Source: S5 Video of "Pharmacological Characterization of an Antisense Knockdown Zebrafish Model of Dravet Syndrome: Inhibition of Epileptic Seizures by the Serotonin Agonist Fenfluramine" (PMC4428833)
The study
The authors inject one- to two-cell zebrafish embryos (AB strain) with a translation-blocking morpholino against scn1Lab, the zebrafish ortholog of the sodium-channel gene SCN1A, or with a control morpholino. They study larval behaviour, forebrain electrical activity, response to heat and response to anti-epileptic drugs.

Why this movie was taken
It is one of six videos of single larvae made to look at behaviour in more detail than an automated tracker allows. This one is a control larva (control morpholino, not prevented from filling its swim bladder) at 5 days post fertilization. The others show scn1Lab morphants, controls kept from filling their swim bladders, and a 6-day control. One larva is in a glass well (inner diameter 7 mm, depth 2 mm) of embryo medium at 28°C, filmed through a stereomicroscope. Greyscale, no fluorescent marker, single panel. The methods give 20 s of filming, one frame every 200 ms (101 frames). No printed clock or scale bar.

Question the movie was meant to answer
What posture and movements does a control larva of this age show when left undisturbed in the well?

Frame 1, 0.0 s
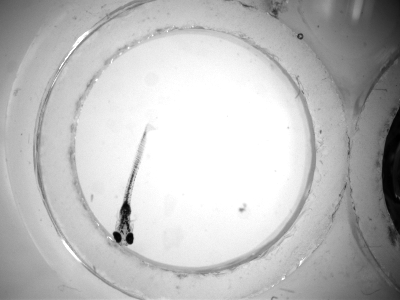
This 5-day zebrafish larva is a free-swimming animal whose brain, spinal cord and axial muscle already work as a complete locomotor system. In zebrafish of this age, hindbrain neurons recruit spinal circuits that contract the left and right muscle segments alternately, producing short swim bouts separated by rest. The vestibular system and a gas-filled swim bladder help keep the body upright and buoyant. Neuronal sodium channels, including the one encoded by scn1Lab, support the action potentials that run these circuits. The control morpholino should leave that channel intact, so this animal provides the undisturbed baseline for judging posture and movement in the morphants.

At this moment the larva is already beating its tail. The rear half of the tail is smeared and leans about 10° to the left, the caudal fin is fanned out, and the left pectoral fin is lifted, so spinal output is under way. The larva is dorsal-up, with both pigmented eyes visible on either side of the head and its snout at the well wall. The beat is shallow, with no whole-body bend of the kind an escape would produce. A rounded, darkly pigmented bulge at the rear of the trunk is probably the inflated swim bladder, since the 6-day inflated control has one there and the control kept from inflating its bladder does not.

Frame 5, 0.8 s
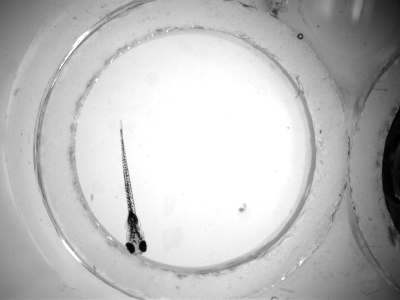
The larva ends the bout it was in, rests, and makes a second bout that turns it to its left along the wall. By 0.2 s the tail is straight and sharp; the head has advanced about 0.15 mm with hardly any turn, so the first bout, as far as it was filmed, was mainly forward thrust. The body holds still to 0.4 s. At 0.6 s the rear half of the tail sweeps to the left while the trunk stays nearly straight, and the right pectoral fin is extended. By 0.8 s the tail is straight again, the heading has turned by roughly 13–15°, almost all in this second bout, and the head has slid about 0.35 mm further along the wall.

Such small, tail-weighted beats fit routine turns or slow swims, in which hindbrain and spinal circuits drive stronger contraction on one side. The lifted right fin opposite a left tail bend fits the fin–tail coupling described for slow swimming [PMC3281131]. A whole-body escape bend is not seen, though 200 ms sampling misses individual beats. The larva stays dorsal-up throughout, so its postural control holds during movement. Wall contact might have prompted the turn.

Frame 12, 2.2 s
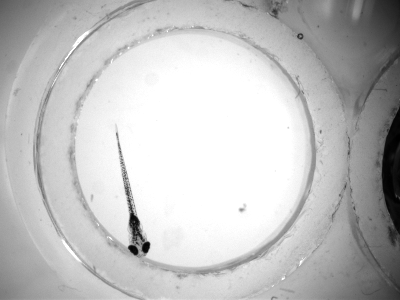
The larva mostly rests, with one small reorientation that coincides with a sudden convergence of its eyes. It holds still from 0.8 to 1.2 s. By 1.4 s it has turned about 3–4° further to its left and advanced roughly 0.1 mm along the wall, and both eyes have rotated toward the snout, raising the angle between their long axes from about 28° to 65°. Eyes and body then stay put to 2.2 s. The shift falls between two still periods while nearby debris stays put, so it was active; a small tail beat or a pectoral fin stroke could explain it.

In larval zebrafish every hunting routine starts with such a convergent saccade, and high vergence is then held to widen the binocular view ahead [PMC7618497]. Spontaneous convergence is rare, at least in tethered larvae [PMC4386024]. The larva has therefore probably fixed on something ahead of it, perhaps a particle or a reflection at the wall, though no prey is visible. The straight, dorsal-up posture suggests balanced axial muscle tone and intact equilibrium, with no visible twitching at this sampling rate. The repeated left turns fit either wall following or the turn chaining known in free-swimming larvae [PMC4841782].

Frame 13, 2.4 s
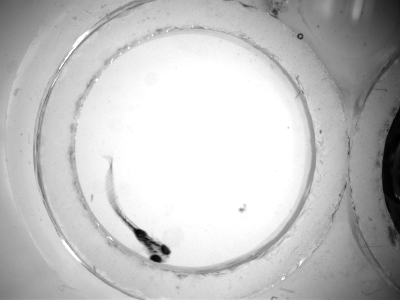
The larva breaks off its eye convergence with a stronger swim bout that combines a left turn with forward propulsion, the largest movement so far. Within 200 ms the heading swings about 33° to its left, the head advances roughly 0.6 mm, and the eyes swing back apart, from about 62° to 33° between their long axes. The bout is probably still under way: the tail is curved to the left and smeared by motion, the caudal fin is fanned at a different angle, and the head is slightly blurred.

In other work, larvae diverge their eyes on leaving the high-vergence hunting state, after a strike or when they give up tracking [PMC7618497]. Turning this far aside fits giving up better than a strike, though what the larva was looking at is unknown. The blur narrows just ahead of the caudal fin, as expected if a bending wave is travelling down the tail, with a leftward bias steering the turn. The trunk stays fairly straight, which fits a routine turn better than a C-shaped escape, though the first bend could have fallen between frames. Both eyes remain visible from above, so balance holds. Another leftward turn fits either wall following or a persistent turning bias.

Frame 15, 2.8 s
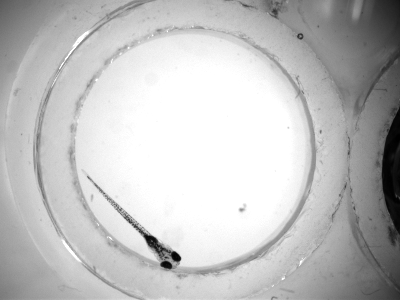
The larva finishes the bout with forward propulsion rather than further turning, and is back at rest by 2.6 s. Its head has advanced about 0.4 mm along the wall since 2.4 s at almost unchanged heading, while the tail has swung back from the left into line with the trunk. It then holds the same position and sharp outline to 2.8 s, so the whole bout lasted less than 400 ms.

A turn early in the bout followed by straight swimming fits zebrafish routine turns, in which a strong one-sided bend usually precedes more balanced left–right beats. Here the wall may also have deflected the larva, since its right side lies against it. The rapid stop suggests spinal motor output ended and water drag, perhaps with wall contact, absorbed the remaining momentum. Return to a straight, dorsal-up rest, with no visible continued beating or twitching, points to a well-terminated bout and strengthens the routine-turn reading over an escape.

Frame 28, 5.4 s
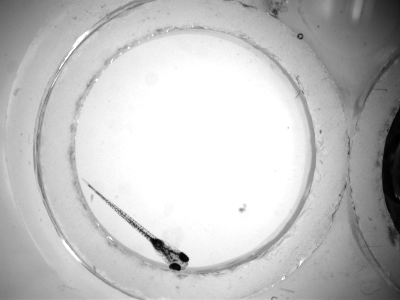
The larva rests for about two seconds, then makes another small swim bout. It holds the same place and a straight tail from 2.8 to 4.6 s, the longest pause so far, which fits the bout-and-rest swimming of zebrafish at this age.

At 5.0 s the tail forms a shallow S, with its middle displaced slightly to the left and the smeared caudal fin swept to the right, toward the wall. Opposite bends at two levels are the clearest sign yet of a travelling wave, probably from left–right alternating spinal output reaching successive muscle segments with a delay. The trunk stays fairly straight and the head has barely moved, so this beat is probably early in the bout and is too shallow for a C-shaped escape.

By 5.4 s the larva is straight and dorsal-up again, having advanced roughly 0.25 mm and turned about 4–5° further left. This modest turn fits continued wall following, though a leftward bias remains possible.

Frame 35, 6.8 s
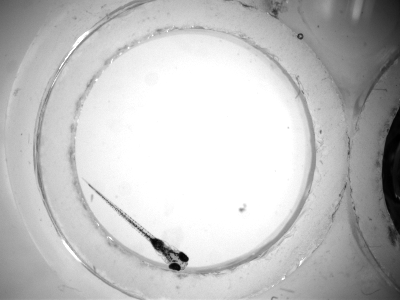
The larva rests through this interval, with no swim bout in the sampled frames. Its eyes, trunk and tail tip keep the same place and heading from 5.4 to 6.8 s, so the last bout ended cleanly without a further turn or visible after-beats. Spinal locomotor output is probably silent or too weak to move the body between bouts, while postural control keeps the larva dorsal-up.

The one subtle change is in the tail, whose pigment rows look slightly closer together by 6.4–6.8 s than at 5.4 s. With the eyes fixed and no sideways bend, this may be the tail slowly rolling about its long axis as it settles after the bout, though a slight focus shift could look similar. The leftward turns have paused while the larva still touches the wall, so wall contact alone does not continually trigger turning. This does not separate wall following from a turning bias.

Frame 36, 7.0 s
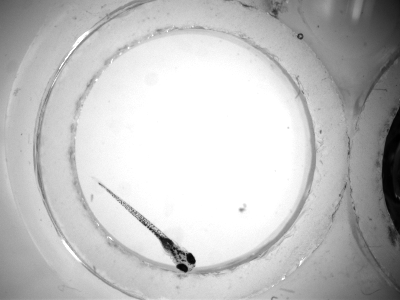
The larva ends its roughly 1.4 s rest with another small swim bout, mainly forward thrust, and shifts its gaze to the right. Between 6.8 and 7.0 s the whole body moves ahead by about 0.2 mm and also shifts to its left, away from the right-hand wall, while nearby debris stays put, so this is active swimming, not drift. The tail moves left slightly more than the head, leaving the body axis about 2° further to the right. Both eyes rotate rightward together, by about 10–20°, a conjugate saccade. In other work, larvae pair conjugate saccades with turns to shift gaze the same way [PMC7618497], so the slight right turn was probably steered by the brain, though the snout sliding along the wall could have contributed. This weakens a strict leftward turning bias.

The bout may still be under way. The tail's pigment looks broader and less orderly while the eyes stay sharp and evenly spaced, so the tail is probably beating at low amplitude or twisting about its long axis, with the head upright. The nearly straight body argues against a large turn or escape bend at this instant; weak, fairly balanced left–right spinal output would fit.

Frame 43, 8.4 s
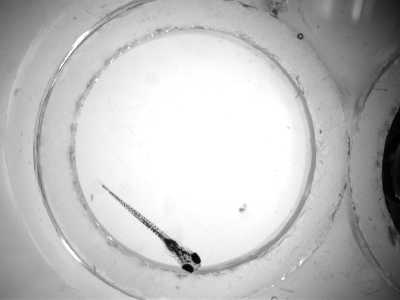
The larva ends the bout by 7.2 s, rests for about a second, then makes another weak swim bout. Its head scarcely moves from 7.0 to 8.2 s. Between 8.2 and 8.4 s the head slides about 0.15 mm along the wall, the tail follows, and the heading turns roughly 2–3° to its left. The leftward bias is therefore still possible, though the curved wall could guide so small a turn.

After 7.0 s the tail's broad, scattered pigment draws into narrower rows by 7.6 s without visible beating, then broadens again with the new bout at 8.4 s. This repeats the change seen after 5.4 s, so the tail probably rolls slightly about its long axis during a bout and settles back at rest. That favours axial twist over the low-amplitude beat suggested at 7.0 s, and makes a chance focus shift less likely. Meanwhile both eyes stay visible from above, so equilibrium holds through these weak, well-separated bouts.

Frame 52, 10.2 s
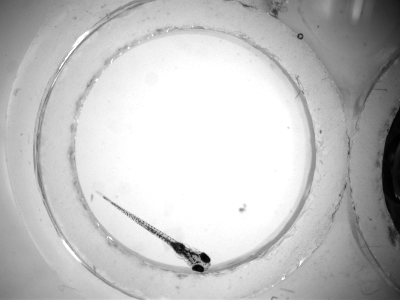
The larva rests for about 1.6 s, then makes another small bout combining a left turn with forward thrust. Its head and heading hold from 8.4 to 10.0 s, so the weak bout at 8.4 s ended cleanly. By 10.2 s the head has advanced about 0.3 mm along the wall, the tail has swung toward the wall, and the heading has turned about 7° left. The body is already straight and sharp, so the turning beat itself fell between samples. Leftward-biased spinal output probably drove it, but the wall could also have guided the snout.

The tail's pigment again narrows gradually through the rest and broadens with the bout, a third repeat that strengthens the axial-roll reading. A larval tail is flattened side to side, so the narrow view is probably the more upright one. Because narrowing takes over a second, slow postural or buoyant settling fits better than continued tail beating.

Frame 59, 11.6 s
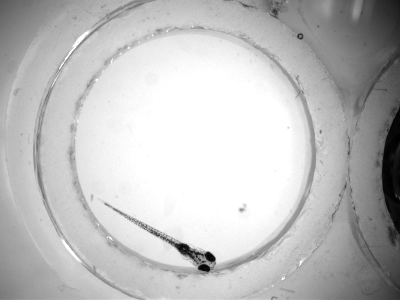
The larva rests for about a second, then makes another small forward bout with a left turn. Its head and heading hold from 10.2 to 11.2 s. At 11.4 s the tail forms a shallow S, the forward part bowed slightly left and the end hooked, before the head has appreciably moved, and the pectoral fins seem to lift from the trunk. As at 5.0 s, opposite curvatures along the tail fit a wave of alternating left–right muscle contraction passing tailward. By 11.6 s the tail is straight, the head has slid about 0.15–0.2 mm along the wall and the heading has turned about 5° left, so most of the displacement follows this bend.

The tail's pigment narrows during the rest, stays narrow at 11.4 s, and broadens only by 11.6 s. The presumed axial roll therefore probably develops late in the bout, perhaps as thrust or wall contact tilts the body before it settles again. Steering by the wall and a leftward motor bias both remain possible.

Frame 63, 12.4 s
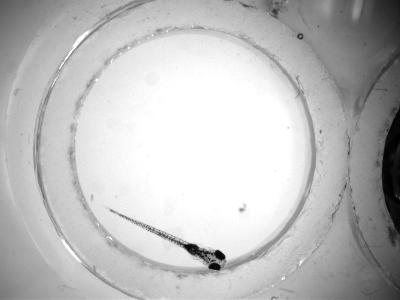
The larva rests only briefly, holding its place and heading from 11.6 to 12.0 s, then makes another forward bout with a left turn. By 12.2 s the tail forms a clear S: its forward part bows slightly left, its rear part toward the wall, and its end hooks back left, while the head has barely moved and a pectoral fin seems to lift. For the third time the bends precede displacement, which fits alternating left–right muscle contraction travelling tailward to generate thrust. By 12.4 s the head has advanced about 0.3 mm along the wall and turned roughly 5° left, and the tail is straight again, with no sign of a whole-body escape bend.

The tail's pigment narrows only modestly during the short rest and is broad again after the bout, supporting an axial roll late in the movement. The next bout therefore probably began before settling was complete, so full settling does not seem to be required. Wall guidance and a leftward motor bias remain inseparable.

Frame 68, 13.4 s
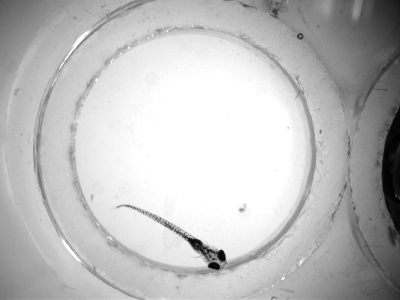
The larva rests for about 0.8 s, then converges its eyes and starts a bout with its first clear rightward bend. Head and heading hold from 12.4 to 13.2 s while the tail's pigment narrows slightly, consistent with the axial roll settling again. By 13.4 s the tail curves to the right along most of its length, its end hooking toward the wall, and the head has swung about 13° right while scarcely advancing. The angle between the eyes jumps from about 28° to nearly 60°, mostly because the left eye rotates toward the snout. The right pectoral fin is extended.

This is the second convergence in the movie and the first with a visible bend. In tethered larvae the left eye rotates more when a prey-like target lies to the right [PMC4386024], and hunting larvae orient with J-turns, one-sided bends of the far tail that change bearing without approach [PMC3281131]. A hunting-like orienting turn to the right is therefore likely, though no target is visible. Stronger contraction of the right axial muscles probably produces the bend. The bout's net turn is not yet known, but it weakens a strictly leftward motor bias. The bend is too shallow for a typical C-shaped escape. The pigment is already broad while the tail is bent, so the presumed roll is not confined to the end of a bout.

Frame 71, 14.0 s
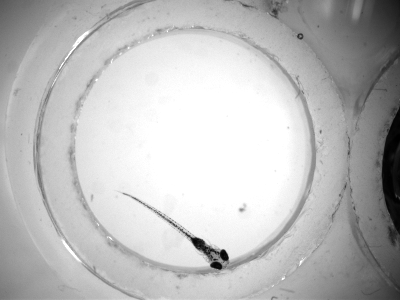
The larva keeps its eyes converged while it finishes the rightward-bend bout and starts a second rightward bend almost at once. By 13.6 s the tail has straightened and by 13.8 s the head has swung back about 6° left, so a little under half of the right swing was a passing half-beat and about 7° remains. The angle between the eyes stays near 50°, so the visual state behind the first bend has probably not ended. The right pectoral fin, extended at 13.4 s, is folded at 13.6 s while the left is out. Larval pectoral fins alternate in slow swimming but not in J-turns [PMC3281131], so this bout may combine the two.

By 14.0 s the tail curves gently toward the wall, most strongly near its end, and the head has pivoted about 6° right again, while the trunk shifts left around the almost stationary snout. Right axial muscles probably contract more strongly, further weakening a fixed leftward bias. Repeated rightward bends with converged eyes and no approach fit an attempt to orient toward something on the right. The tail's pigment narrows by 13.8 s, so the presumed roll can settle faster than the earlier second-long settling suggested.

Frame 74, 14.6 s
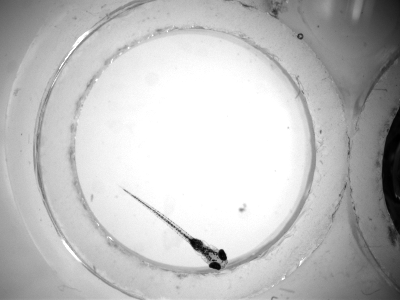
The larva ends its second rightward bend and rests, keeping part of the turn. By 14.2 s the tail is straight, its end having swung back from the wall, and by 14.4 s the head has rotated about 3–4° left, undoing roughly half of the 6° right pivot. It then holds nearly still to 14.6 s. Right axial muscles have probably relaxed, with body stiffness or a weak left contraction restoring the line; 200 ms sampling cannot separate these.

The two bends together leave the body about 11° further to the right than before the first one. This lasting right turn, made toward the wall, argues against a fixed leftward bias and is hard to explain as passive wall guidance. The head gains no ground and slips back by about 0.05 mm, and the eyes stay converged at about 50°. Bearing changed without approach while vergence stayed high, as in the orienting phase of hunting, though the wall ahead may also have blocked any advance. The paired bends end in a straight, dorsal-up rest with no visible twitching, which fits brief, well-terminated motor output rather than convulsive movement.

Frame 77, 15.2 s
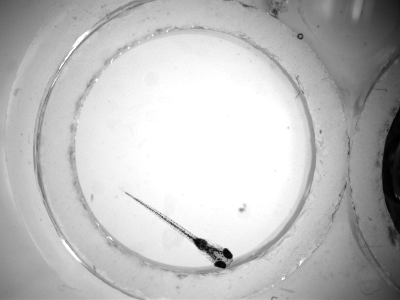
The larva releases its eye convergence and resumes forward travel along the wall with a weak bout that turns it slightly left. It rests from 14.6 to 14.8 s with the eyes still converged. By 15.0 s its head has slid nearly 0.2 mm along the wall, its heading has turned roughly 2–3° left, with the tail end shifting toward the wall, and the angle between the eyes has dropped from about 45° to 30°, close to its usual value. Nearby debris stays put, so this is active movement. The body is already straight, and to 15.2 s it stays essentially in place, so the tail beat fell between samples and the bout lasted less than 400 ms.

A small burst of alternating spinal output probably drove it. As at 2.4 s, a swim bout and eye divergence come together, which fits leaving a hunting-like state, and ordinary progress along the wall returns with a small left turn. Wall guidance could produce that turn; a leftward motor bias could still contribute. The tail's pigment rows look slightly more spread after the bout, a weak further sign of axial roll, while both eyes stay visible and balance holds.

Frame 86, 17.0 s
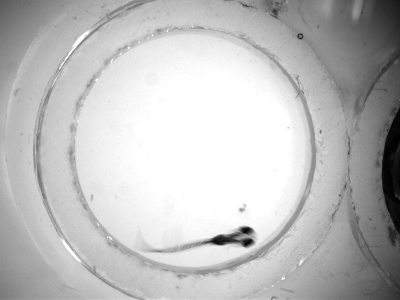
The larva converges its eyes a third time, stays at the wall for about a second, then leaves it with the strongest bout so far, a left turn with forward thrust. From 15.4 s the angle between the eyes rises, reaching about 65° by 16.0 s and holding to 16.8 s. Meanwhile the snout shuffles back and forth by less than 0.1 mm, the pectoral fins spread at 16.0 and 16.4 s, the tail end hooks slightly and the heading drifts only about 2–3° right. Small fin and tail movements with held vergence again fit a hunting-like state, in which the larva may be holding its place before something at the wall; no target is visible.

Then, within 200 ms, the heading swings roughly 40° left, the head moves about 0.95 mm and comes clear of the wall, and the eyes, though blurred, no longer look converged. The bout is still under way: the caudal fin fans leftward from a gently curved tail, as expected of a travelling bending wave with left-biased spinal drive. As at 2.4 s, a strong left turn ends the convergence, as if the larva abandons what it was viewing. A routine turn carried on into swimming fits best, but an escape-like first bend could have fallen between frames. The tail's pigment broadens from 15.8 s without forward travel, so weak fin and tail activity may be enough to roll it.

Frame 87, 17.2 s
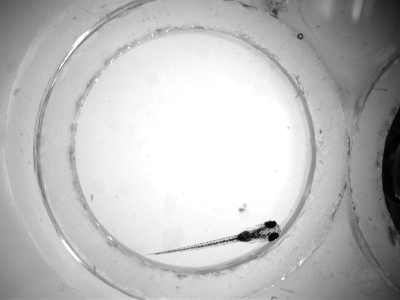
The larva finishes its strongest bout with forward thrust, as it did in the smaller turn-then-swim bout at 2.4–2.6 s. Since 17.0 s its head has advanced about 0.7 mm while the heading has turned only a few degrees further left. The body travels across open water, so its own tail beats, rather than the wall, probably drive this phase. Early left-biased spinal drive has probably given way to more balanced left–right alternation, although the beats themselves fall between samples.

The tail has swung back from its leftward fan into line with the trunk, and the eyes and pigment are sharp, so the larva has stopped or nearly stopped, within about 400 ms of leaving rest. Its right eye and snout now lie at the wall, which may have helped brake it along with water drag. The short bout and straight, dorsal-up finish favour a routine turn over a sustained escape, and show no lingering tail beats or loss of balance.

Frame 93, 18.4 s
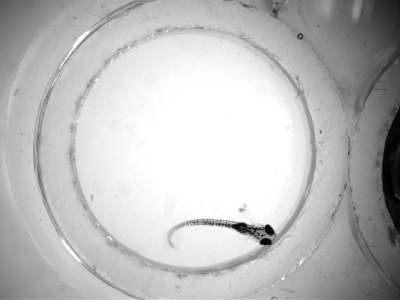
The larva rests for about a second, then converges its eyes and makes its strongest body bend so far, to the right. Its head and tail hold nearly still from 17.2 to 18.2 s, confirming that the big bout had ended cleanly. By 18.4 s the head has pivoted about 30° right, toward the wall, without gaining ground. The trunk and mid-tail swing left, and the tail hooks back right, so head and tail-end directions differ by over 90°. The angle between the eyes jumps from about 20° to nearly 50°, almost entirely because the left eye rotates toward the snout. Only the rear tail is strongly smeared, so it is probably moving fastest.

Strong contraction of right axial muscles probably drives this. The combination repeats the event at 13.4 s: a far-tail bend to the right, a mainly left-eye convergence and no forward travel. That fits a large J-turn, the orienting turn of hunting larvae, toward something on the right, though no target is visible. A C-start is less likely, since curvature is greatest in the rear tail, but cannot be fully excluded at 200 ms sampling. Bending toward the wall is hard to explain as passive guidance, so it weakens both wall steering and a fixed leftward bias. Its net turn is not yet known. Both eyes remain visible, so balance holds.

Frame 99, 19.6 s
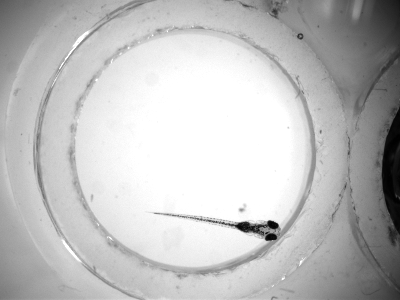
The larva unwinds its strong rightward bend slowly, with its eyes still converged, then releases the convergence and makes another weak forward bout along the wall. The tail is only gently curved and already sharp by 18.6 s, keeps a small end hook at 18.8 s with both pectoral fins spread, and is straight by 19.0 s, while the angle between the eyes stays at about 40–55°. J-turns can hold the tail to one side for hundreds of milliseconds [PMC4281881] and always involve the pectoral fins [PMC3281131], so this gradual recovery fits a J-turn better than a C-start, which is normally followed by fast propulsion. Passive recoil, further unseen beats or a wall blocking thrust could also contribute. The head swings back only about 10° left, so about 22° of right turn remains, further weakening a fixed leftward bias.

At 19.2 s the tail forms an S with a smeared rear, again fitting a tailward wave of alternating muscle contraction, and the eyes have swung apart to about 26°. By 19.4 s the tail is straight and the head has advanced only about 0.1 mm. For the fourth time, convergence ends as a swim bout begins or runs. The tail's pigment broadens with this bout and narrows again by 19.6 s, as axial roll and settling would predict, while the larva rests dorsal-up.

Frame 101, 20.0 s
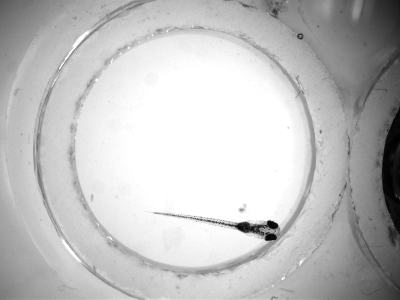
The larva rests through the last 400 ms, so the weak bout at 19.2–19.4 s ended cleanly. Its eyes, trunk and straight tail keep the same place and heading, with no further turn, convergence or after-beat. Spinal locomotor output is probably silent or too weak to move the body, while postural control holds the animal dorsal-up with its snout at the wall. The tail's pigment hardly changes, so this short rest adds no real test of the axial-roll reading.

Over the 20 s, this control larva shows mostly still, straight, upright rest broken by brief bouts, from weak forward slides to two larger left turn-and-swim bouts and two episodes of rightward bending. Four times it converged its eyes for about 0.8–1.4 s, twice together with the rightward bends, and each time a swim bout accompanied the release. This resembles the orienting and giving up of hunting larvae, so the sensory and motor system is engaged, although no target is visible. Each bend resolved, with no sustained convulsive movement or loss of balance, although 200 ms sampling could miss fast twitches. Left turns predominated, but two lasting right turns argue against a fixed bias. Wall contact may have shaped much of this behaviour.

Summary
This larva swims in brief bouts separated by rest, and four times it converges its eyes as hunting larvae do. In larval zebrafish, hindbrain neurons recruit spinal circuits that contract left and right axial muscle alternately, while the vestibular system and swim bladder support upright balance.

S-shaped tails at 5.0, 11.4, 12.2 and 19.2 s fit this travelling wave. Most bouts were weak forward slides along the wall, often with small left turns. Two stronger left turns led into forward swimming (2.2–2.6 s and 16.8–17.2 s), the second across open water, and both ended an eye convergence. Rightward bends at 13.4 and 14.0 s together left a lasting right turn of about 11°; a stronger one at 18.4 s unwound gradually by 19.0 s and left about 22°. Both episodes of bending came with converged eyes.

The larva followed about a quarter of the wall and turned roughly 90° left overall. Rests lasted from about 0.4 s to just over 2 s, and it ended at rest. The sodium channels supporting these circuits were not observed directly.

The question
The movie answers the posture part clearly and the movement part partly. At rest this control larva holds a straight, dorsal-up posture with both eyes visible from above (5.4, 11.6, 15.2 and 20.0 s), and a rounded bulge at the rear of the trunk, absent in the control kept from inflating its bladder, fits an inflated swim bladder. Its movements are short, mostly under 400 ms: weak forward bouts (7.0, 11.4–11.6 s), turn-and-swim bouts (2.4–2.6, 17.0–17.2 s) and rightward orienting bends (13.4–14.0, 18.4 s). Eye convergence (1.4–2.2, 13.4–14.8, 15.6–16.8, 18.4–19.0 s) is part of its repertoire. I saw no sustained convulsion or loss of balance.

Sampling every 200 ms misses individual beats, fast twitches and possibly the first bend of an escape. Near-constant wall contact shapes the movement, and this is one animal for 20 s without a morphant alongside.

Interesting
1. The angle between the eyes jumps from about 20–35° to about 45–65° in four episodes, and each ends with a swim bout. In larval zebrafish a convergent saccade starts every hunting routine [PMC7618497], and the right bends with mainly left-eye rotation resemble J-turns toward a target on the right [PMC3281131, PMC4386024]. Confidence in the eye movement is high, in hunting moderate, because no prey is visible; particles or reflections at the wall could be the target. Filming with and without prey-like specks, and in a non-reflecting well, would test this.

2. The tail's pigment rows broaden around many bouts and narrow during rest (2.6–4.0, 5.4–6.8, 7.0–8.4, 8.4–10.2 s) while the eyes stay equally sharp. This may be axial roll corrected by slow postural settling; tilted larvae recover upright within seconds by a slight vestibular body bend, and fail to when the swim bladder is deflated [PMC10006170]. Confidence is moderate. Simultaneous side and top filming, with and without swim-bladder inflation, would test it.

3. The larva usually rests with its snout angled about 30–55° into the wall on its right, and its net left turn roughly matches the arc it travelled. Wall deflection, touch-guided following or a left motor bias could explain this. The 6-day control turned mainly right with the wall on its left and mainly left with the wall on its right, which favours the wall. Confidence in the pattern is good, in its cause moderate. A larger arena and repeated trials would separate these.

